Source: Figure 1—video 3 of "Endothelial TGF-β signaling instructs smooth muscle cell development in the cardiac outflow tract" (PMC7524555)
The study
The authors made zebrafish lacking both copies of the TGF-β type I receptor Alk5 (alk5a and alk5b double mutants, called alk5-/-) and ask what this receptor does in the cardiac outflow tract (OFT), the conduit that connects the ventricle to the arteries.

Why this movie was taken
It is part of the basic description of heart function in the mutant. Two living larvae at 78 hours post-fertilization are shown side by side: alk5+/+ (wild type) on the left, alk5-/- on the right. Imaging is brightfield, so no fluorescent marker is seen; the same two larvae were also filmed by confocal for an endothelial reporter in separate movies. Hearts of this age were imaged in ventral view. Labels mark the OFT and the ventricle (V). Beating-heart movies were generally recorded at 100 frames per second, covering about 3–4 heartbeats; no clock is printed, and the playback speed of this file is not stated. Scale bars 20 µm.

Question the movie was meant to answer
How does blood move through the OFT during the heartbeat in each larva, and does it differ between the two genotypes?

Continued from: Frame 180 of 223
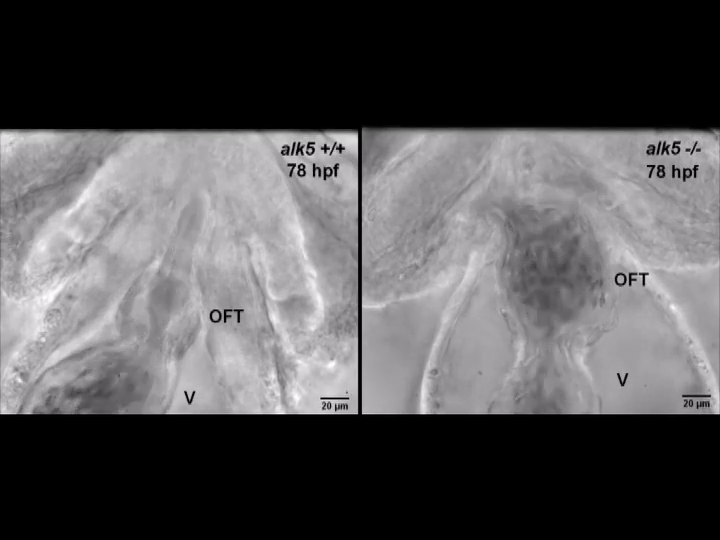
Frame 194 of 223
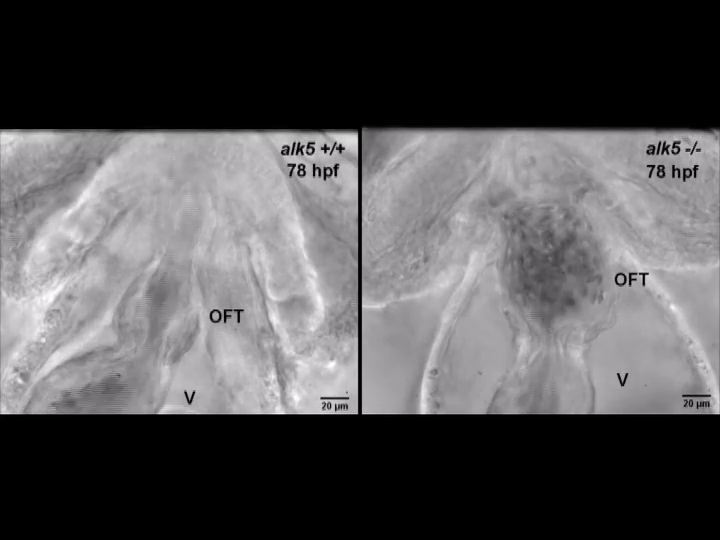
The mutant ventricle goes from late systole into relaxation, and blood runs back through its open junction again. Forward flow slows, and cells in the pool, neck and ventricle become sharp and still for a few frames. Cells below the neck then turn and move away from it, accelerating into a smooth cone as the ventricular walls begin to spread. The pool's lower tip tapers and blurs into the neck, and the cells above start to drift back after it. The pool has narrowed only from about 73 to 71 µm, so this is the beginning of the return flow. It follows the same reversal in the last beat by about 64 frames. The change of direction occurs at the neck first and spreads up the sac, as expected if the relaxing ventricle pulls blood from it.

The wild-type OFT stays widely filled, its stream about 25–30 µm across, as its ventricle empties. The stream then thins in density at about the same width, consistent with a distended lumen passing less blood late in ejection.

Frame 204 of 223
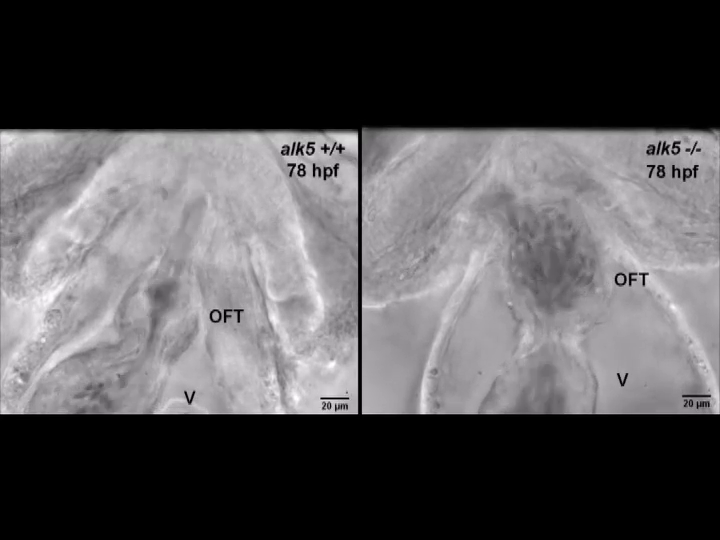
The mutant ventricle refills in part with blood from its own OFT. The cells in the pool move about 10 µm back toward the ventricle, converging on the neck in streaks, while the pool narrows from about 71 to 63 µm and draws away from the loose wall beside it. The lower edge keeps tapering into the neck and rounding up again as cells there speed up and are lost from view. Blood at the distal corner also moves toward the pool, so the drainage is mainly backward. As the ventricular walls round outward, the smooth cone darkens and condenses into a mottled mass below the neck, most likely as atrial inflow joins the returned blood.

The wild-type heart finishes ejection. Its ventricle pales and its cells sharpen, while OFT blood separates into a distal streak toward the ventral aorta and a compact cluster about 20 µm wide. Most of this beat's blood has thus moved on, leaving a small residue with a thin tail toward the junction.

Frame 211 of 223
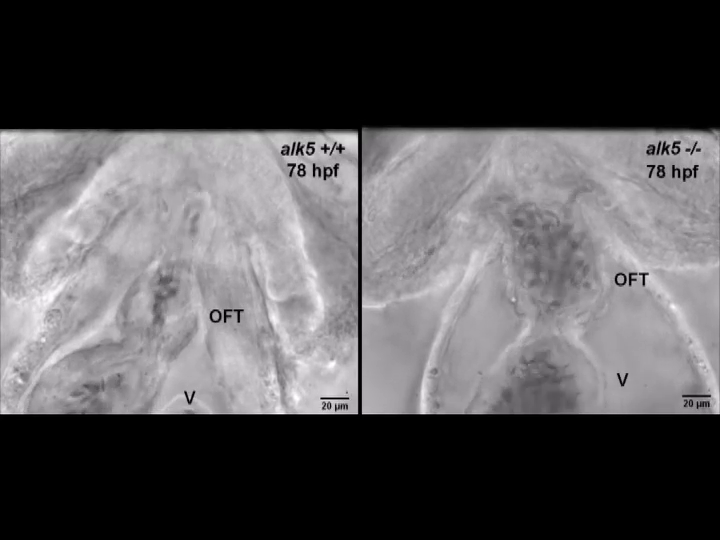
The mutant OFT goes on emptying toward the ventricle until almost the end of the interval. Its pool shrinks from about 63 to 53 µm wide and its cells keep moving back, slowing and becoming distinct as they do. The neck is pinched and pale, so any red cells crossing it cannot be resolved, and some blood may leave out of the plane. Below, the ventricular walls spread into a rounded dome, and the smooth cone becomes a dense mass of distinct cells as inflow, most likely from the atrium, takes over. The wall beside the pool folds as the sac deflates, so little tension probably remains in it. The fall in width repeats that of earlier diastoles, so the return flow recurs every beat.

The wild-type OFT enters diastole with only a small residue. Its cluster loosens into a short file of resolved cells that creeps forward, and the distal streak breaks into a few cells moving on near the ventral aorta, as expected once ejection has ended behind a closed junction.

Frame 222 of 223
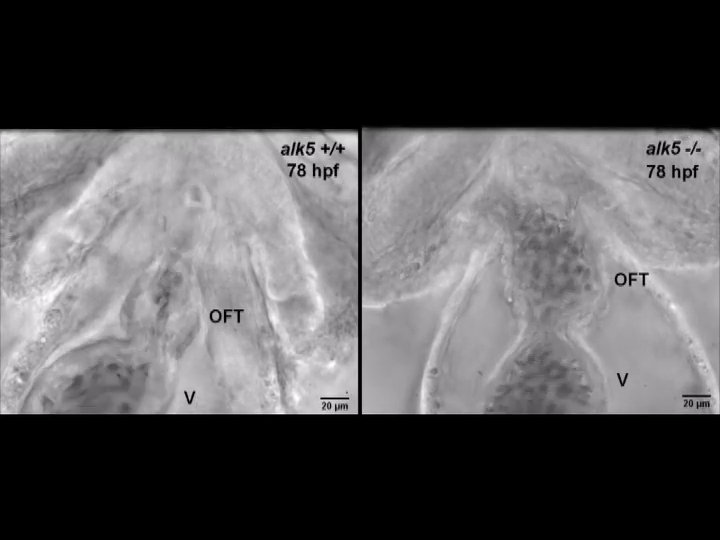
The wild-type ventricle receives its fourth late filling pulse, about 59 frames after the last and again most likely atrial. A few nearly still cells give way within four frames to dense, smeared blood that bulges the wall toward the OFT. The OFT residue stays almost in place and loosens slightly as the last distal cells move on, so its junction again appears closed to bulk flow.

The mutant ventricle, slightly ahead, completes filling as packed cells rise toward the neck and the tapered dome opens into a broader channel. Reflux has ended and the OFT pool rests at about 50 µm wide. Its lower edge sags to meet the ventricular cells, and both slip slightly backward as the neck widens; ejection is not yet visible.

Over the movie, the wild-type OFT moves each beat's blood on toward the arteries in systole and diastole alike. The mutant's swells with each ejection, then sends much of that blood back into the relaxing ventricle. Without Alk5 the junction fails to hold during relaxation, but brightfield cannot show whether its cells are at fault or the dilated wall keeps it from closing.

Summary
The zebrafish ventricle pumps blood in pulses, and the OFT should stretch to accept each pulse and recoil to send it on. The wild-type OFT completes this cycle each beat. Late filling pulses, probably atrial, swell its ventricle near frames 46, 106, 163 and 222 without visibly moving the OFT cells. Ejections begin near frames 2, 61, 120 and 178, sending a stream about 25 µm wide toward the ventral aorta. Afterwards cells beyond the OFT travel another 25–35 µm forward during diastole. The beat lasts about 59 frames. Only about two thirds of the file's frames are distinct recorded images, so this is about 0.39 s if filmed at 100 frames per second.

The mutant beat is slightly longer, about 64 frames or 0.43 s. Its blood pool swells to about 73 µm in systole (ejections from about frames 33, 98 and 163) and shrinks to about 50 µm in diastole (20–30, 84–95, 150–160, 214–222), but never empties. As the ventricle relaxes, the whole pool reverses and converges on the neck (1–21, 61–84, 126–151, 191–213). Run-off into arch arteries could not be resolved.

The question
Yes, for these two larvae. The wild-type OFT carries blood forward during ejection and keeps draining forward in diastole, with only a 4–5 µm backward slip just before each ejection. The mutant OFT carries blood forward in systole, then backward for about a third of the beat. Cells just below its neck stop, turn and move into the ventricle (58–61, 121–127, 187–193). Per beat, cells in the upper pool move 36–39 µm forward and about 20 µm back. These are displacements in one plane, so they do not give a volume fraction, and some of the later backward motion may come from the sac shrinking. One larva per genotype cannot establish how general the difference is.

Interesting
1. The mutant junction may close too late or too loosely. In the endothelial movies of these larvae, the wild-type walls meet for about 40% of the beat, whereas the mutant's come together for roughly 20%. At 78 hpf other larvae have only rudimentary valve leaflets [PMC11998914], so a wide sac could hold them apart. Sure of the reflux, unsure of the cause. Imaging leaflets and red cells together, before and after dilation begins, would test this. Fish lacking *ltbp1* and *ltbp3* also combine OFT aneurysm with regurgitation [PMC8990920].

2. The sac is not simply unable to deflate. Its endothelial outline narrows from about 78 to 52 µm each beat, against 43 to 34 µm in the wild type, and its outer wall folds as it does so. Recoil may be misdirected through an open junction, or ventricular suction may empty a slack wall. Sure of the narrowing, unsure of the force. Measuring pressure in both chambers, or stopping the ventricle and watching the sac, would separate these.

3. The mutant OFT endothelium experiences flow that reverses every beat. Reversing flow induces *klf2a* in atrioventricular valve precursors [PMC2773122], so it could alter OFT endothelium too and worsen the dilation. Sure of the reversal, speculative on effect. A *klf2a* reporter, with the heart stopped before dilation as a control, would test this.

